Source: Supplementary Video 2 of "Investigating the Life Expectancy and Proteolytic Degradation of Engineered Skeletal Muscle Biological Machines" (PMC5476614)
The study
The authors build millimetre-scale "bio-bots" from mouse C2C12 myoblasts in a gel of fibrin and Matrigel, which compacts into a muscle strip around a 3D-printed hydrogel skeleton (a flexible beam joining two rigid pillars). They study how cell-secreted proteases break down the strip and how aminocaproic acid (ACA), a serine protease inhibitor, affects it.

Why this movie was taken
It tests the function of an old strip, kept for 7 months in medium with 3 mg/ml ACA (3x ACA). Electrical pulses are applied, at the rate printed top right: 1 Hz in the first frame, 2 Hz in the last. Single greyscale view, no fluorescent marker; the strip is the dark body, the skeleton the paler, translucent part. The printed clock runs from 00:10 to 00:25 (apparently minutes:seconds). 109 frames. Scale bar 1 mm.

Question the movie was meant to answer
Does a muscle strip of this age respond to electrical pulses, and if so, how does it behave at each pulse rate?

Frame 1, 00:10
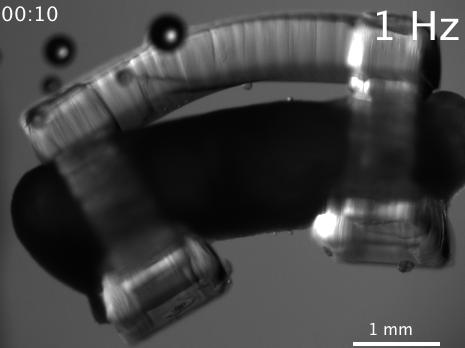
This bio-bot is a small muscle-and-skeleton machine: C2C12 myoblasts, fused into multinucleated myotubes within a fibrin–Matrigel gel, form a strip that loops around two rigid pillars joined by a flexible beam. In working muscle of this kind, each electrical pulse depolarizes the myotube membranes, the sarcoplasmic reticulum releases calcium, and myosin pulls on actin. The summed force draws the pillars together and bends the beam, which springs back as calcium is pumped away. The cells' own proteases, notably those of the plasmin system, normally digest the fibrin that carries this force; ACA restrains plasmin activation and fibrin binding. The experiment asks whether excitable, contractile myotubes remain after 7 months, and whether they can follow 1 Hz and then 2 Hz.

For now, the strip is structurally intact and holding its skeleton under load. It spans both pillars without a visible break, compact and thick enough to block the light, while the beam arches and one pillar leans strongly inward. That bend probably reflects standing tension from cell traction and gel compaction, accumulated over culture. A single frame cannot separate this passive tension from a twitch in progress, nor does an intact strip prove living, excitable myotubes; only movement in time with the pulses would.

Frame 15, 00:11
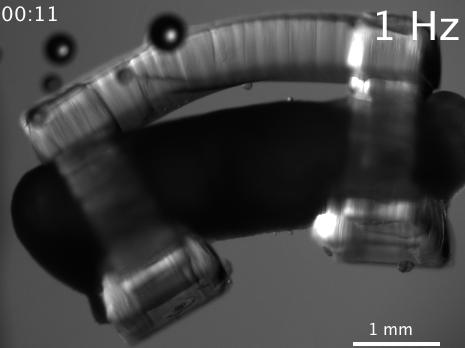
The strip twitches twice, once in 00:10 and once in 00:11, about a second apart as expected at 1 Hz. Each time both pillar feet are drawn toward each other by about 0.01 mm, closing the gap by roughly 0.025 mm, and within about a fifth of a second they are back at rest. The leaning pillar rocks, its foot going inward while its beam end dips and shifts outward, and the upright pillar is carried inward together with most of the beam. Opposed motion of the two feet fits shortening of the strip between them and not drift of the device.

So contractile myotubes persist at 7 months. The quick pull is probably a brief calcium release that drives cross-bridges, and the recoil probably combines calcium reuptake with the springing back of the bent hydrogel. The stroke is tiny beside the standing bend, perhaps because few aligned fibres work against stiff, compacted matrix. The full bend is still there after each twitch, which supports the earlier reading that it is standing load and not a contraction in progress. Two twitches a second apart suit the printed rate but cannot yet separate pacing from spontaneous beating.

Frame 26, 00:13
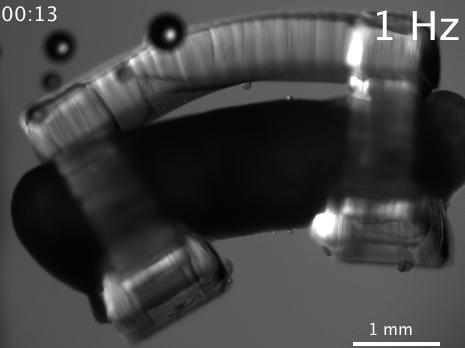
The strip keeps time with the 1 Hz pulses: it twitches in 00:12, relaxes fully, and is shortening again at 00:13, a second later. That makes four pulls evenly spaced by one second. Each draws the pillar feet about 0.02 mm closer, shared between the two. The upright pillar moves at its junction with the beam almost as much as at its foot, so it travels with the beam as one piece, and bending is taken up mainly toward the leaning pillar.

Such regular spacing at the printed rate suggests that myotubes still couple pulse-driven depolarization to calcium release and cross-bridge force after 7 months. The long rest between pulls implies that calcium is cleared well before the next pulse, with the beam's elasticity restoring the pillars. No pulse trace is shown, and the paper's companion movie reports spontaneous contraction of a strip under the same treatment, so intrinsic beating near this rate remains an alternative.

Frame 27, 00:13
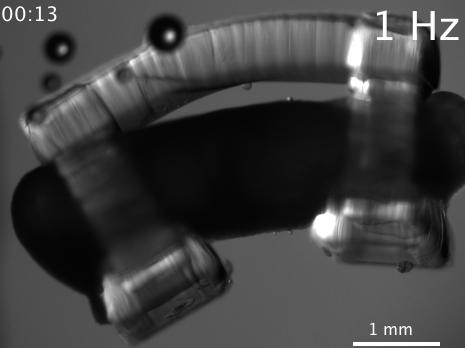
The strip is still contracted here, just past the height of the pull that began the last step. Both frames fall within the same twitch: the feet stay close together and have parted by only about 0.003 mm, with roughly 0.015 mm of the approach still held. Cross-bridges are therefore probably still attached while calcium begins to fall.

The whole device and the bubbles beside it also settle together by about a hundredth of a millimetre. That shared motion is separate from the contraction, because only the spacing between the pillars reports shortening of the strip. Holding most of the pull for a frame step of about 0.14 s fits a muscle twitch, which lasts a few tenths of a second, better than an instantaneous jolt.

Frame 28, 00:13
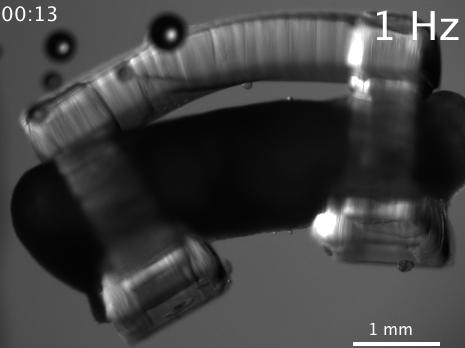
The strip now relaxes, ending the twitch held through the previous step. Still within 00:13, the leaning foot and the upright foot each move outward by about 0.007–0.008 mm, so the pillars part by roughly 0.015 mm and return to their resting spacing. The bent hydrogel probably pushes them back as calcium returns to the sarcoplasmic reticulum and cross-bridges let go.

The device and the neighbouring bubbles also shift back together by about a hundredth of a millimetre, reversing the shared settling just described. That rocking cannot account for the feet separating in opposite directions. Full return in a single frame step, about 0.14 s, shows that relaxation is fast compared with the one-second spacing of pulses. The bend that remains is again the standing tension, carried by compacted matrix and perhaps resting cell traction.

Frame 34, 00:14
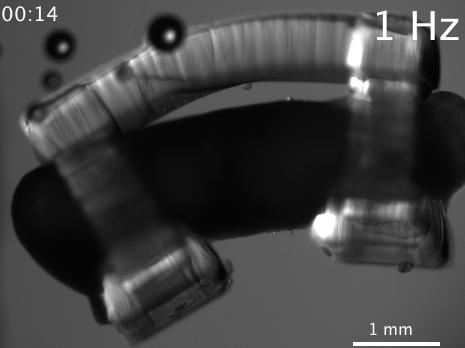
The strip pulls again, right on time. It rests for most of this interval, then shortens over the last two frames, midway through 00:14 and one second after the previous twitch. The leaning foot moves inward by about 0.012 mm and the upright foot by about half that, so the pillars close by roughly 0.018 mm, and the beam shifts along with them. Opposed motion of the two feet again marks shortening of the muscle, distinct from the shared rocking seen at 00:13.

This fifth pull keeps the one-second spacing, which strengthens the case that the myotubes answer each 1 Hz pulse. The long quiet period is what single twitches should leave: a brief calcium release and cross-bridge cycling, then most of a second at rest. The large standing bend is unchanged, so active force still adds little to passive tension.

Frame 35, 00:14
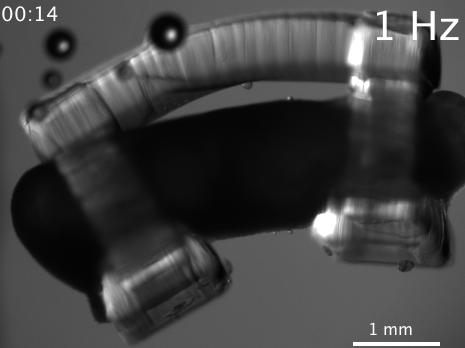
The strip relaxes after the pull that ended the last interval. Still within 00:14, the two feet ease apart, the leaning one outward by about 0.010 mm and the upright one by about 0.008 mm, which returns the pillars to their resting spacing in one frame step.

The myotubes are probably pumping calcium back into the sarcoplasmic reticulum while their cross-bridges detach, so the bent hydrogel can spread the pillars again. The device and the free bubbles also rise together by a similar amount, so only the parting of the feet counts as relaxation. Recoil this quick and complete, as after the earlier pulls, leaves ample rest before the next 1 Hz pulse, and the persisting bend shows that passive tension dominates the load.

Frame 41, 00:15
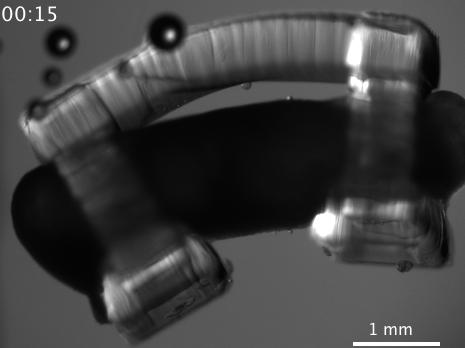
The strip twitches again, building over the last two frames, midway through 00:15. The leaning foot moves inward by about 0.011 mm and the upright foot by about 0.012 mm, so the pillars close by just over 0.02 mm. The upright pillar's junction with the beam shifts as far as its foot, and the leaning pillar's beam end dips and moves outward, so the leaning pillar tilts a little further while the rest of the skeleton is drawn toward it.

The pull comes one second after the one at 00:14, the sixth in an even series, so the strip probably answers every 1 Hz pulse with one brief, calcium-driven twitch. Its stroke is no smaller than those before it, so neither fatigue nor missed beats show. The 1 Hz caption disappears in this last frame, while the strip is shortened; whether the pulses stop with it must be judged from the next movement.

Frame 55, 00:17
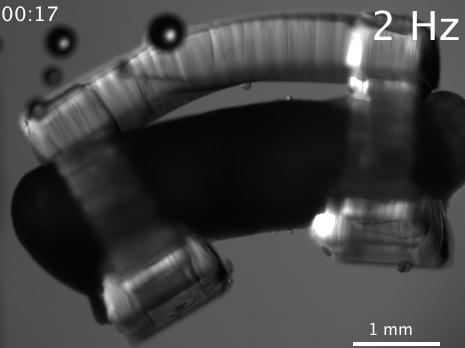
The strip goes on twitching once a second even while no rate is printed. It relaxes fully from the 00:15 pull, rests, contracts at 00:16, relaxes again and is contracting once more in the last frame, at 00:17, just as the 2 Hz label appears. Each contraction draws the feet about 0.025 mm closer, with the leaning foot and the upright foot each moving inward by about 0.012 mm, as before. The missing caption is therefore not a pause in activity; most simply, pulses continued at 1 Hz until the rate was changed.

An intrinsic rhythm is possible, since strips under this treatment also beat spontaneously in the paper's companion movie, but it would have to hold exactly the one-second timing of the labelled period. Between twitches the pillars return to the same resting spacing, so the standing bend does not need a contraction to sustain it and probably comes from compacted matrix and resting cell traction. At 2 Hz the myotubes will have half as long to clear calcium between pulses.

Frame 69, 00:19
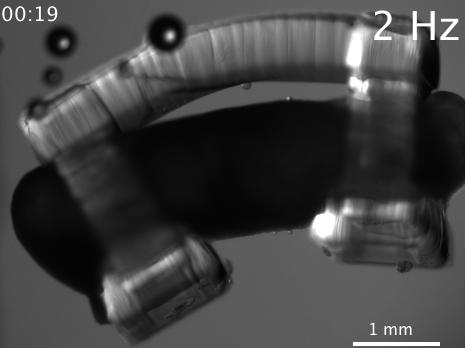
The strip doubles its twitch rate at once under the 2 Hz label. It relaxes from the contraction that coincided with the label, then contracts four more times, about half a second apart, at the end of 00:17, twice in 00:18 and again in 00:19, and is still shortened in the last frame. Each fully sampled twitch brings the feet about 0.025 mm closer, as at 1 Hz, and the pillars spread back to their resting spacing between pulls.

The switch from one-second to half-second spacing, without a skipped beat or gradual acceleration, strongly favours pacing by the pulses over spontaneous beating. The myotubes are probably releasing calcium at every pulse and clearing it in time: a twitch lasts roughly 0.3 s from onset to full relaxation, so about 0.2 s of rest remains at this rate. Equal strokes with full recoil mean that twitches do not fuse and force is not visibly summing. The unchanged large bend again points to tension that does not depend on pacing.

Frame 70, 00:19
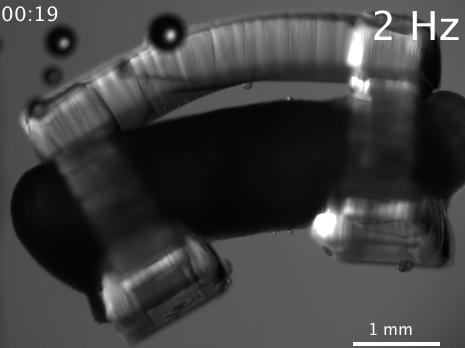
The strip relaxes from the fourth half-second twitch after the label changed. Still within 00:19, the upright pillar moves outward by about 0.011 mm at foot and hinge alike, the leaning foot eases outward by about 0.009 mm, and the pillars are back at their resting spacing. The leaning pillar's beam end rises and moves inward again, so that pillar loses its extra tilt while the beam and the upright pillar swing away together.

This is the relaxing half of the contraction in the previous frame. Calcium is probably being pumped back into the sarcoplasmic reticulum, cross-bridges detach and the hydrogel recoils. A return of about 0.02 mm within one frame step leaves the strip rested before the next 2 Hz pulse. The standing bend remains, still dominated by tension independent of pacing.

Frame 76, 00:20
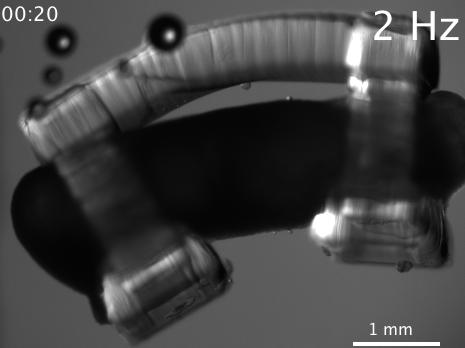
The strip contracts twice in this interval, in late 00:19 and again in 00:20, half a second apart, and ends it shortened. Each time the upright pillar is drawn inward by about 0.014 mm, carrying the beam and its resting bubble, while the leaning foot moves inward by about 0.011 mm, so the pillars close by roughly 0.025 mm and part again in between. The free bubbles scarcely follow, so this is shortening of the strip and not movement of the medium.

The myotubes are keeping pace with 2 Hz, with one twitch for each expected pulse and no weakening. Full relaxation between these pulls again implies that calcium is cleared, and cross-bridge force lost, within a few tenths of a second. The upright pillar shifts as much at its hinge as at its foot because it moves with the beam as a unit, while the leaning pillar does the tilting.

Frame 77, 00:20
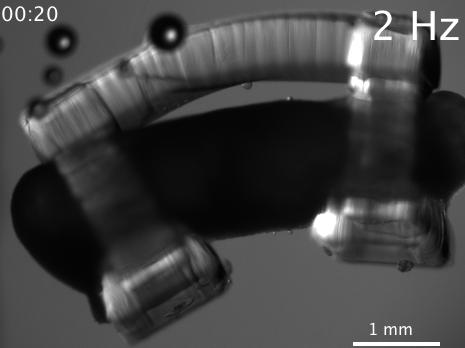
The strip relaxes from the contraction that ended the last interval. Still within 00:20, the upright pillar moves outward by about 0.013 mm, taking the beam and its resting bubble with it, and the leaning foot eases outward by about 0.009 mm. The pillars part by roughly 0.022 mm and regain their resting spacing in one frame step, while the free bubbles hardly move.

A pull and its full reversal in about 0.3 s is what a single twitch should give: calcium probably returns to the sarcoplasmic reticulum, cross-bridges detach and the bent hydrogel restores the pillars. The strip is at rest again before the next half-second pulse is due, so force does not carry over from one twitch to the next. The large standing bend is unchanged.

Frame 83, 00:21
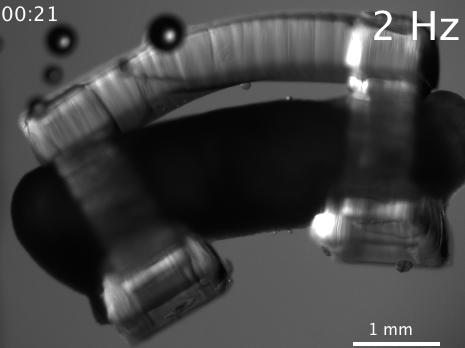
The strip contracts twice more at half-second spacing, in late 00:20 and in 00:21, and ends the interval near its shortest. In each pull the upright pillar shifts about 0.014 mm toward its partner at hinge and foot, taking the beam and its resting bubble along, while the leaning foot moves inward by about 0.011 mm. The pillars fully part between the two pulls, and the free bubbles stay almost still.

The series under the 2 Hz label continues without a missed beat, probably one calcium release and one bout of cross-bridge cycling per pulse. The stroke, about 0.025 mm of closure, matches that of the earlier twitches, so neither fatigue nor a build-up of twitch force is visible. The standing bend still dwarfs this active stroke.

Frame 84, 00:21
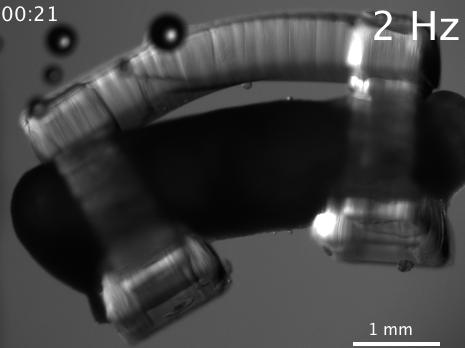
The strip relaxes from the 00:21 contraction. The upright pillar moves outward by about 0.013 mm at both hinge and foot, with the beam and its resting bubble, while the leaning foot eases outward by about 0.010 mm. The free bubbles stay still, so the pillars part by the muscle letting go and not through drift of the medium.

The recoil nearly matches the pull in size, as in the cycles before it. The myotubes are probably clearing calcium into the sarcoplasmic reticulum, releasing cross-bridges and letting the bent hydrogel push back. Relaxation is almost complete within one frame step, well before the next half-second pulse, so force is not summing between twitches.

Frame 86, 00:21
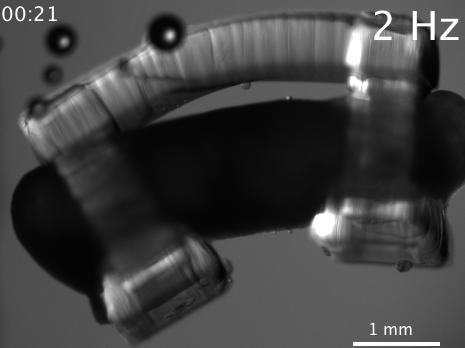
The strip pulls again, half a second after its previous contraction. It first rests, then within a single frame step the upright pillar shifts about 0.015 mm toward its partner at hinge and foot, taking the beam and its resting bubble along. The leaning foot moves inward by about 0.010 mm while that pillar's beam end dips and shifts outward by a similar amount, so the leaning pillar tips slightly further, as added force from the strip below the beam should make it do. The free bubbles stay still, which argues against drift.

Two full contractions with a recoil between them now fall within 00:21, as one twitch per pulse at 2 Hz requires. The myotubes probably clear enough calcium between pulses to twitch separately, and the stroke is the same as in the earlier pulls, without visible summation.

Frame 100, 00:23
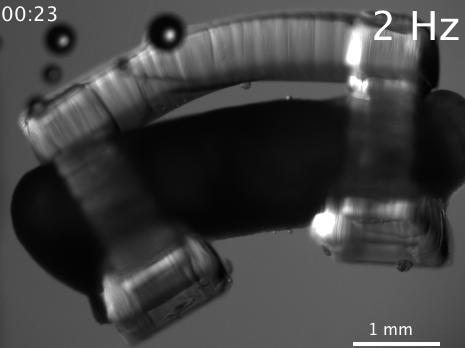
The strip relaxes from the previous contraction by early 00:22, then contracts four more times at half-second spacing, twice around 00:22 and twice in 00:23, and is shortened again in the last frame. Each time the upright pillar is drawn inward by about 0.013 mm and the leaning foot by about 0.007–0.010 mm, and the pillars return to rest between pulls. The free bubbles creep slowly in one direction, so drift of the medium does not explain the reversals.

The unbroken rhythm, with one twitch for each expected 2 Hz pulse, probably means that the myotubes keep releasing calcium and re-sequestering it in step with stimulation. Closure still reaches about 0.024 mm, as at the start of the 2 Hz period, so no fatigue shows over these several seconds. The unchanged large bend shows that active force adds only slightly to standing tension.

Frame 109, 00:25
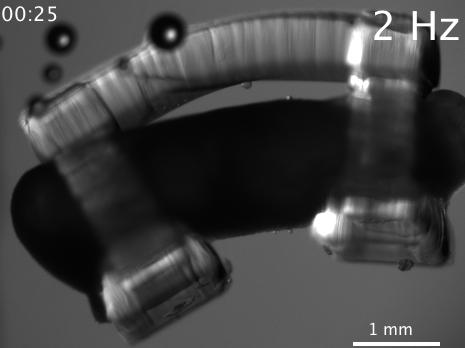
The strip ends the movie relaxed, after two more half-second twitches. It lets go of the contraction held at the turn to 00:24, contracts midway through that second and again late in it, and recoils in the last frame, the upright pillar moving outward by about 0.012 mm and the leaning foot by about 0.008 mm. The scale bar is momentarily doubled in 00:24, but the twitches keep their spacing across it, so it looks like a fault in the printed overlay and not a break in the recording.

Across the movie the strip makes 23 twitches: one per second under the 1 Hz label and through the gap in labelling, then one per half second from the moment 2 Hz is printed, with no skipped beat and no loss of stroke. Excitable, contractile myotubes therefore remain after 7 months in ACA and, most probably, follow the pulses one to one at both rates. The persistent bend shows that most tension does not depend on pacing. Without an ACA-free strip here, this survival cannot be credited to protease inhibition.

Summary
In this bio-bot, myotubes in a compacted matrix pull on two hydrogel pillars. A pulse should depolarize them, release calcium and drive cross-bridge force, and the bent beam should restore the pillars as calcium is re-sequestered. The 7-month strip stayed unbroken and held one pillar strongly tilted and the beam arched from 00:10 to 00:25. This load was present at rest between all twitches, so it probably reflects compacted matrix plus resting cell traction.

On top of it the strip twitched 23 times. Both pillar feet moved toward each other, closing by about 0.025 mm, then returned to rest. The leaning pillar tilted while the upright pillar and most of the beam were drawn toward it as one piece. Each twitch lasted about 0.3 s. Twitches came once per second from 00:10, continued at that spacing through the unlabelled stretch (00:15–00:17), and switched to one per half second as the 2 Hz label appeared. Strokes were about equal at both rates, with recoil between pulls, so twitches did not fuse and no fatigue showed. The strip ended relaxed.

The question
Yes: a strip of this age contracts and most probably follows the pulses one to one. At 1 Hz it gives separate twitches 1.0 s apart with a long rest between; at 2 Hz it gives twitches of the same size about 0.5 s apart, still relaxing between pulls. The sudden doubling of rate exactly at the new label, without a skipped beat, argues strongly for pacing. Spontaneous beating is a real alternative to weigh, because in the paper's other movie a strip under the same ACA treatment starts beating without labelled stimulation and quickens from about one to about two beats per second. It does so gradually, however, unlike the step seen here. No pulse-timing trace is shown, so the coupling is inferred from rate and timing. The movie has no ACA-free strip, so it cannot say that ACA preserved this function.

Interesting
1. The active stroke is tiny beside the standing bend, tilting the leaning pillar by only about half a degree. Matrix stiffening or loss of contractile fibres could explain this. I am confident in the contrast, not its cause. Measure force before and after blocking myosin, then after removing cells, and stain sections for sarcomeres, collagen and core cell death.

2. Strips under this treatment can beat on their own at rates close to those used for pacing. Pulses may drive quiescent fibres or entrain fibres that already fire rhythmically. I am confident that both movies show rhythmic beating, but not which mechanism applies here. Record pulses and calcium together, pace at rates far from the spontaneous one, and test whether beating stops when pulses stop.

3. The resting gap between the feet seems to narrow by about 0.005 mm during the 2 Hz period. Slightly incomplete relaxation could raise resting tension at the faster rate, but a slow shift of the device, also visible, could give the same change. My confidence is low. Pace at stepwise higher rates against fixed fiducials, and look for resting tension that rises with rate and falls when pacing ends.

